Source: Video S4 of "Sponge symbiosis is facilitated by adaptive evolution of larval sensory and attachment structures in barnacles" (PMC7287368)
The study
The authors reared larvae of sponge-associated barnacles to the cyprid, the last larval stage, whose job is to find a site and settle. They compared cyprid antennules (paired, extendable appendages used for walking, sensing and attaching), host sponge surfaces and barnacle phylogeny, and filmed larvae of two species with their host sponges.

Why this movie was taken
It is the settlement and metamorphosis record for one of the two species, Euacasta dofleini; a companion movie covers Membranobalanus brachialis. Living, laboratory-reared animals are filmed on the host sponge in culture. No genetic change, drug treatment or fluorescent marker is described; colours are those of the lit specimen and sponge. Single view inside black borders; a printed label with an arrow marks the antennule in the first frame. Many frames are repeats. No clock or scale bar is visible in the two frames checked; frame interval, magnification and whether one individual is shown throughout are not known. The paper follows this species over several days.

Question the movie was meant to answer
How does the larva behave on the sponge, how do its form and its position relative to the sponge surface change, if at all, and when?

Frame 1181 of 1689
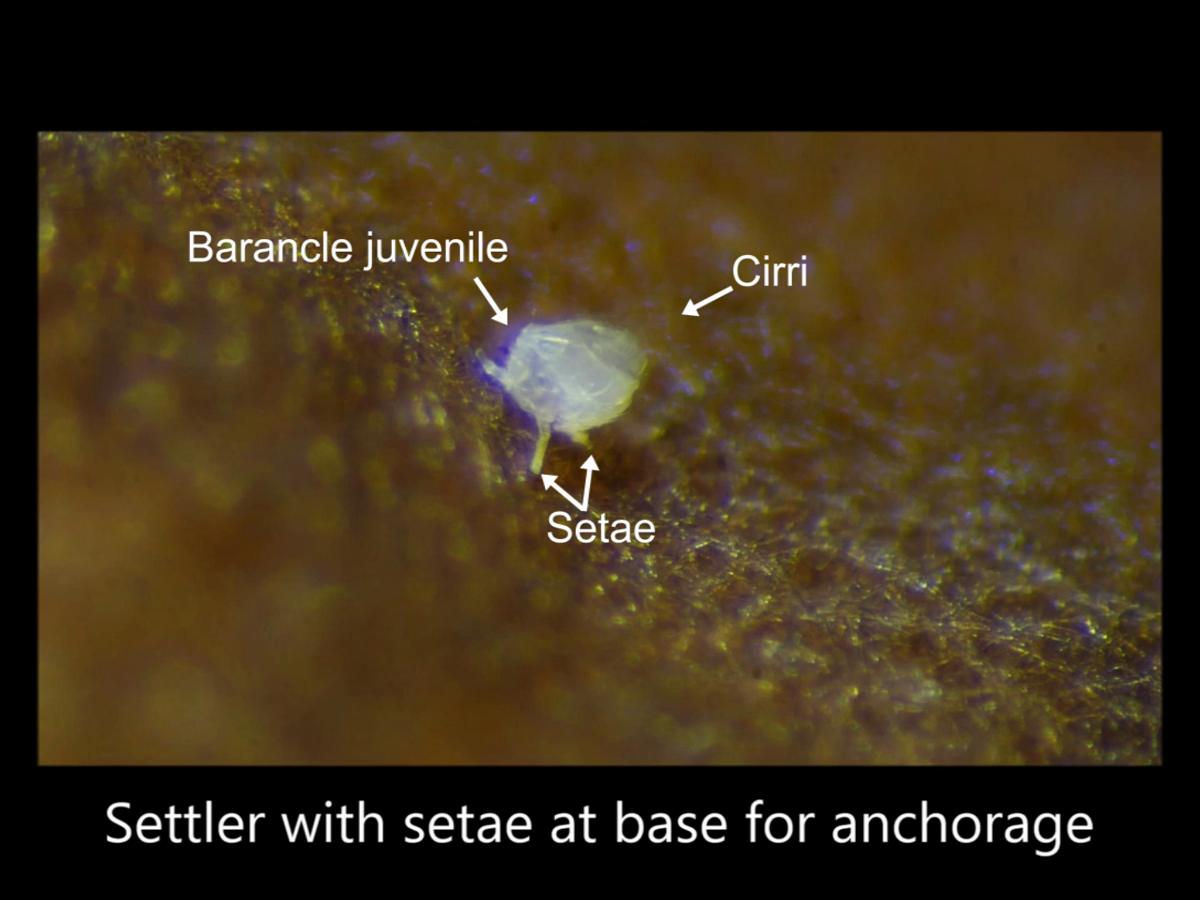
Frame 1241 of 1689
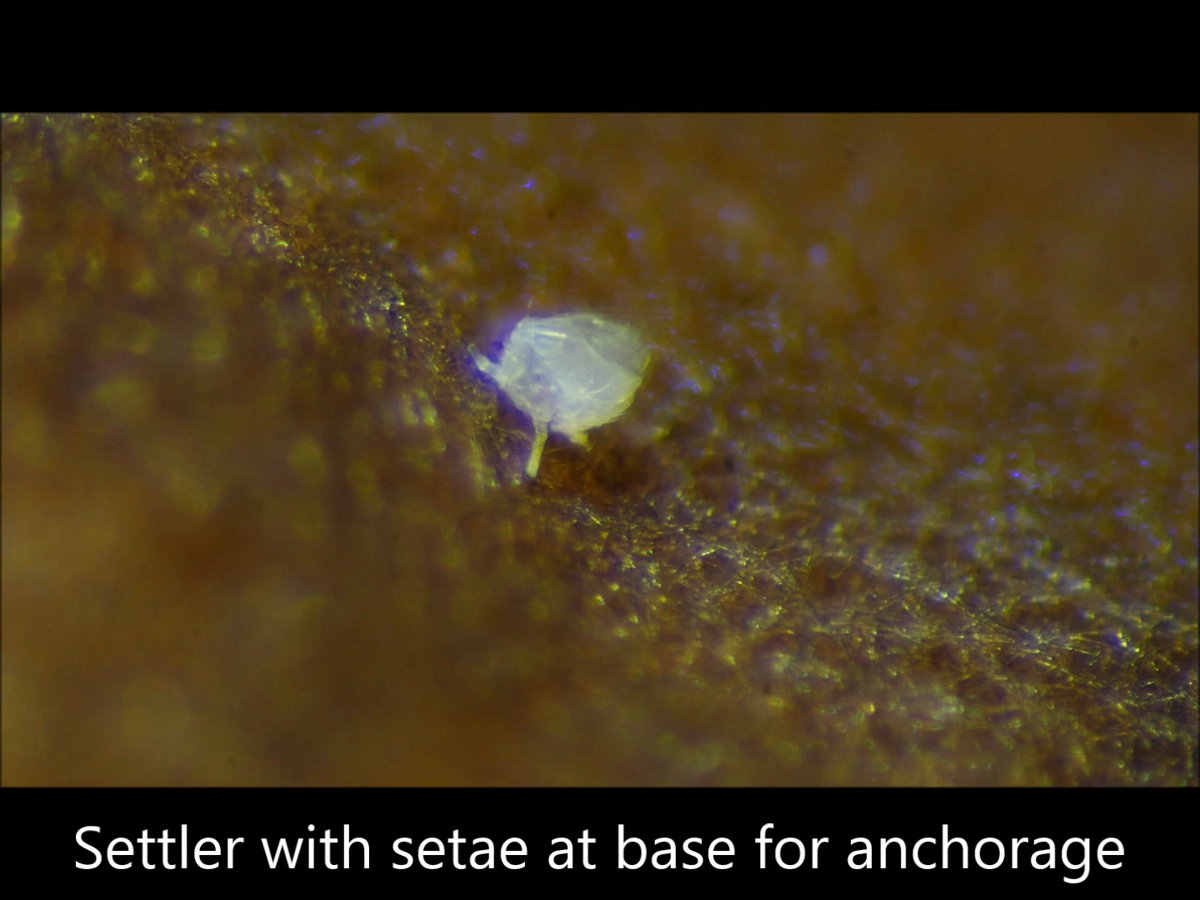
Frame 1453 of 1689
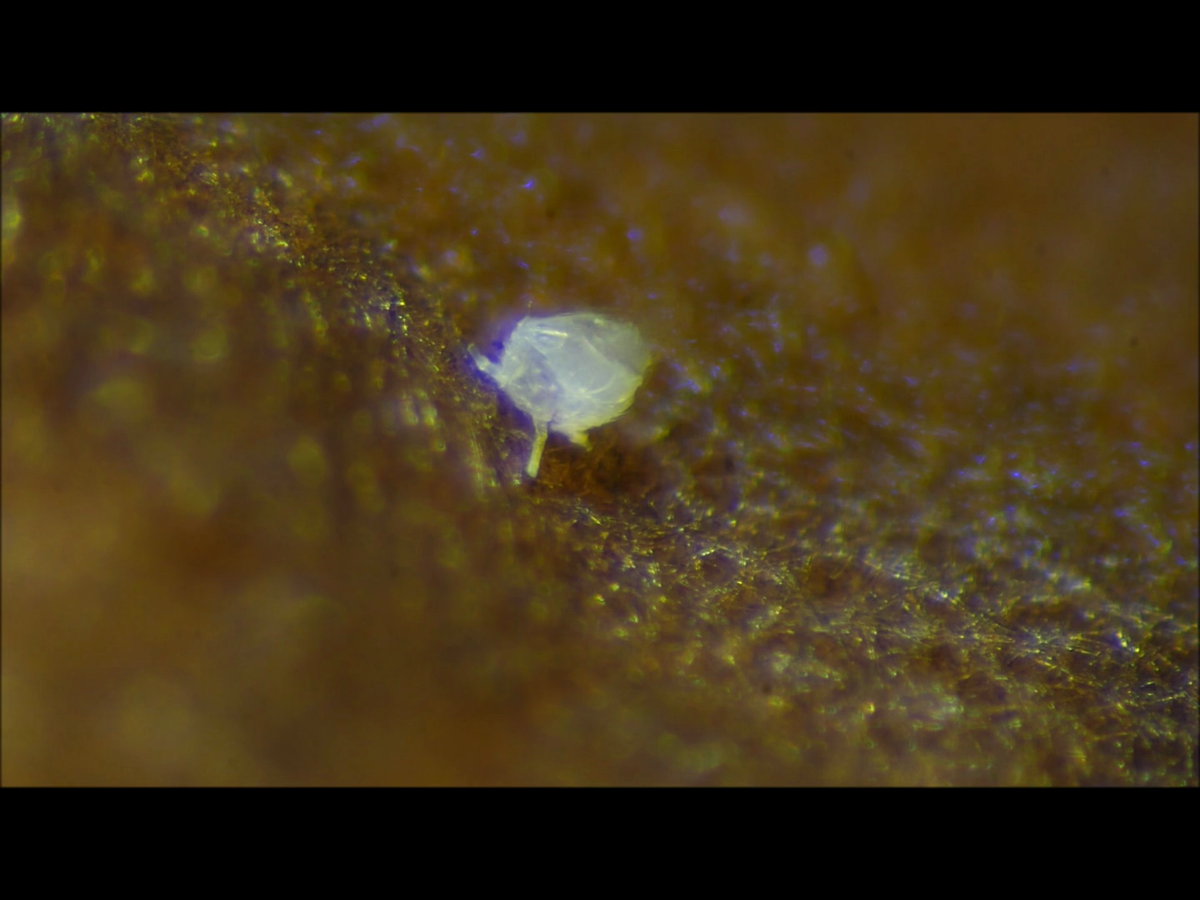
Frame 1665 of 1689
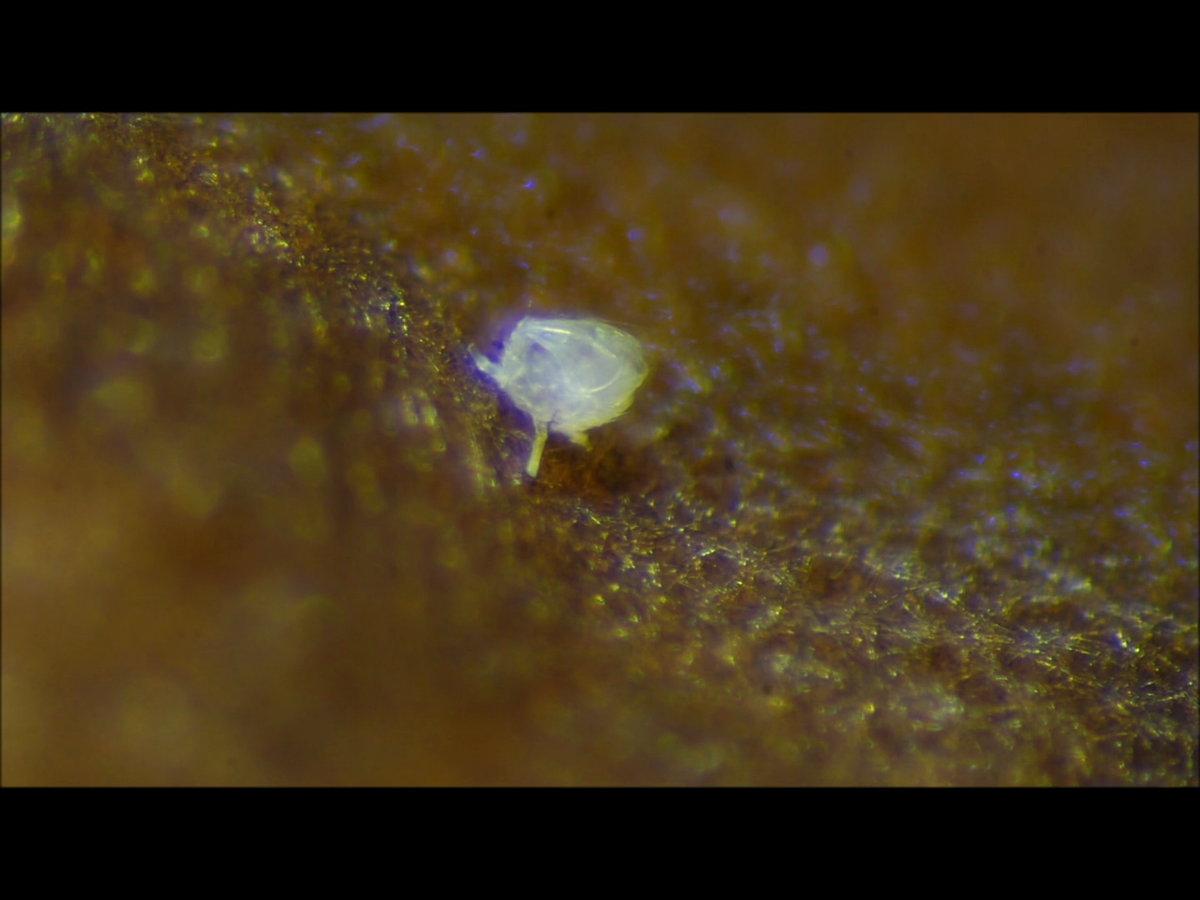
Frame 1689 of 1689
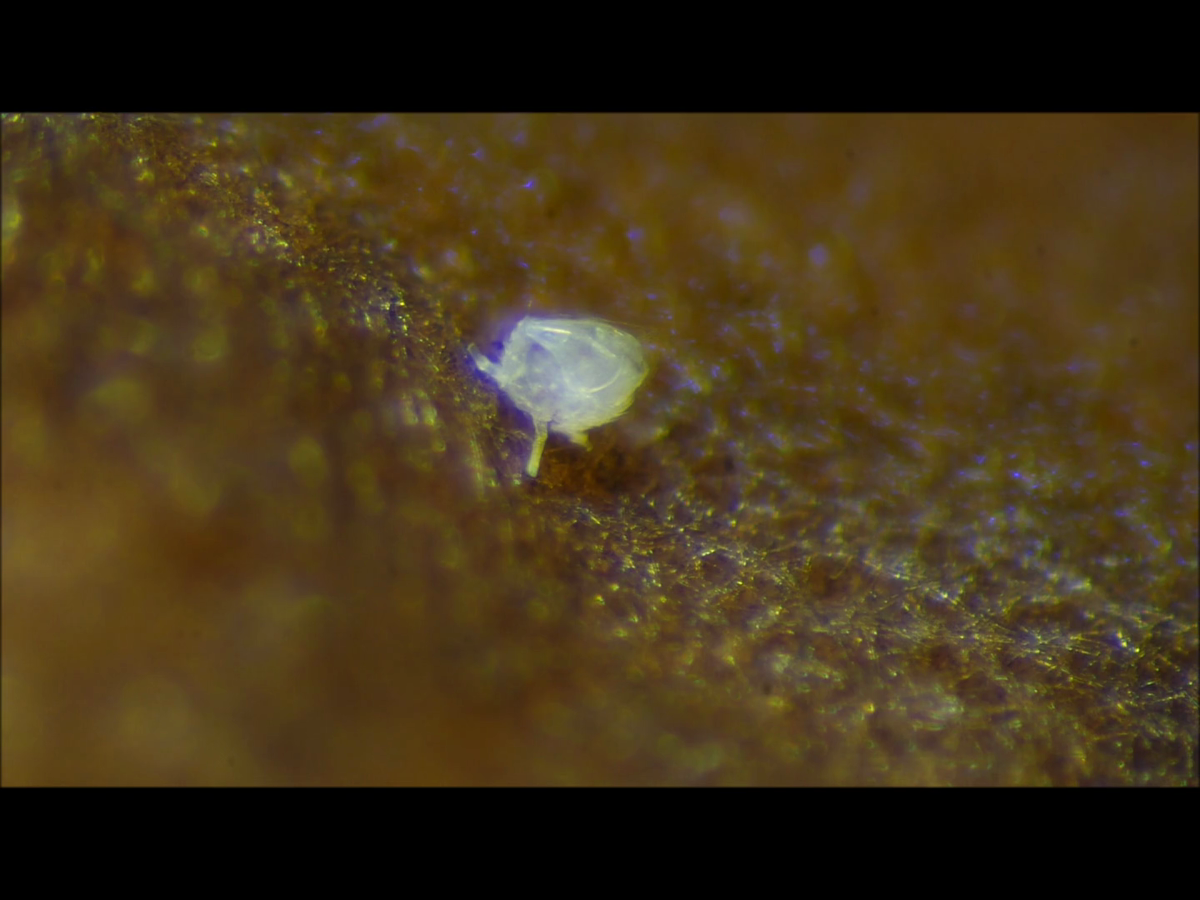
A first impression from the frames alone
The 'setae' include thick, diverging processes that could be retained larval antennules or even sponge spicules. Seen: the rod is stout, of nearly even width and blunt, and its end is visible at the hollow's edge. A second process points toward the sponge ridge from the same basal region, and a third is a short stub. The caption calls two of them setae for anchorage. Established knowledge: a cyprid has two antennules, and in other barnacles these can stay at the attachment site after the moult. Inference: the rod and the ridge-side process could be that pair, now stiff props, with true setae too fine to see. The rod could also be a sponge spicule or a piece of moulted cuticle stuck to the base. If the processes are new epidermal outgrowths, they would be an unusual holdfast for a soft living host.

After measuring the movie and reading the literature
Young sponge barnacle's props are probably shell spines
The thick rods at the base of one young sponge barnacle, which the movie labels setae, are most likely the hard chalky outgrowths that the same paper reports in juveniles by about day 6, although no test of what they are made of was found.

What cannot be tested here comes first: the movie does not show what the rods are made of, whether they have joints, or how they grew. Calcareous composition is the source authors' statement; anchoring is their hypothesis.

The first reader was right that the 'setae' are thick. In one animal, averaged frames show a blunt rod about 53 px long and roughly 10 px wide, a process of up to 40 px toward the ridge, and a stub of about 23 px. Arrows mark only the rod and stub. All three stay still, with median shifts like those of the sponge, though the rod's largest single shift (0.22 px) slightly exceeds background (0.14 px); the cirral end changes most.

Are they retained antennules? Those would be a pair present from the moult. In the one earlier juvenile clip, no rod-length protrusion appears at any of five thresholds, while in the later clip the full rod appears at three of five. The test is imperfect: bright sponge touching the early outline gives patches of 16-22 px at low thresholds, and anything beneath the body would be missed. Width does not help, since an exploring antennule is also about 10 px wide and relative magnification is unknown. In Balanus amphitrite the antennular cuticles are bent and compressed early in metamorphosis.

Are they spicules? Some host spicules are straight and blunt like the rod, and the rod is yellower than the body. But the ridge-side process and stub broaden into the body, and two other juveniles carry similar rods beside what look like thinner spicules (by eye).

The source paper supplies the answer. Figure 4 shows this view at 5 d 15 h with calcareous structures extending from the base, and none at 1 d 20 h. The text reports them after about six days, increasing in number and inserting between spongin and spicules, on juveniles that are not strongly cemented. Figure S3 shows them in two of two juveniles, and Figure S4 shows an adult with dense long spines. That juvenile rods become adult spines is my inference. Finger-like 'calcipeds' are named in another group of sponge barnacles.

None of three other movies shows a juvenile of this species, so repetition there is untestable. Figures 1 and 2 show no juvenile rods.

I put shell or base outgrowths at 92%. The reader's last alternative, new outgrowths used as a holdfast, is the published account; antennules and spicules are unlikely but, for a single rod, not excluded by the pixels. The remaining point is a misleading movie label.

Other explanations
(a) Retained cyprid antennule(s), about 3%. For: one exploring antennule is about 55 px long and 8-10.5 px wide, much like the rod, at unknown relative magnification. Against: three processes rather than two, more on Figure S3 animals, none of rod length in the earlier clip; in Balanus amphitrite antennular cuticles are irreversibly bent and compressed. (b) Sponge spicule(s), about 3%. For: spicules of Xestospongia hosts are straight, of even width and blunt (Figure 2m, n), as is the rod, and the rod is yellow. Against: spicules look much thinner than the rods in Figure S3 by eye, not measured; the ridge-side process and stub widen into the body. For the rod alone this rival is the hardest to exclude. (c) Moulted cuticle, about 1%: does not explain similar rods on the other juveniles. (d) True setae, about 1%: the rod is about 7% of body length in width and the authors' text calls such structures calcareous.

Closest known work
Nearest: PMC7287368 (source, opened): same species, the same view, timing, and proposed use; nothing is left as new except that the movie's label 'setae' conflicts with the paper's 'calcareous structures'. PMC4829799 (opened): Bryozobia rossi, adult sponge barnacle with 'calcipeds', finger- or blade-like calcareous projections of wall or basis; same kind of structure, another subfamily, no juvenile growth in the passages read. PMC3364257 (opened): Balanus amphitrite metamorphosis; gives the fate of the antennules on a hard surface. PMC8561864 (opened): cement gland not detected in sponge barnacles Pectinoacasta and Membranobalanus; does not cover spines in the passages read. PMC9254672: listing only.

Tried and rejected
Width as a test of antennule against rod: they overlap, so not decisive. Colour: rod (142,149,53) and stub (160,160,54) are yellower than the ridge-side process (158,176,154) and body (150,162,158); lighting from one side may do this, but it was not tested. First registration script failed on a library argument, rerun in a check. Equal body size in the two clips was first taken at different thresholds (130 and 110); at matched thresholds the long axis is 141-184 px early and 136-158 px late, so equal scale is not shown. Cut detection in the other movies was ambiguous, so they were viewed by eye. Figure S3 rods could not be measured because the figure is not in the sandbox. Searches in checks found no closer paper.

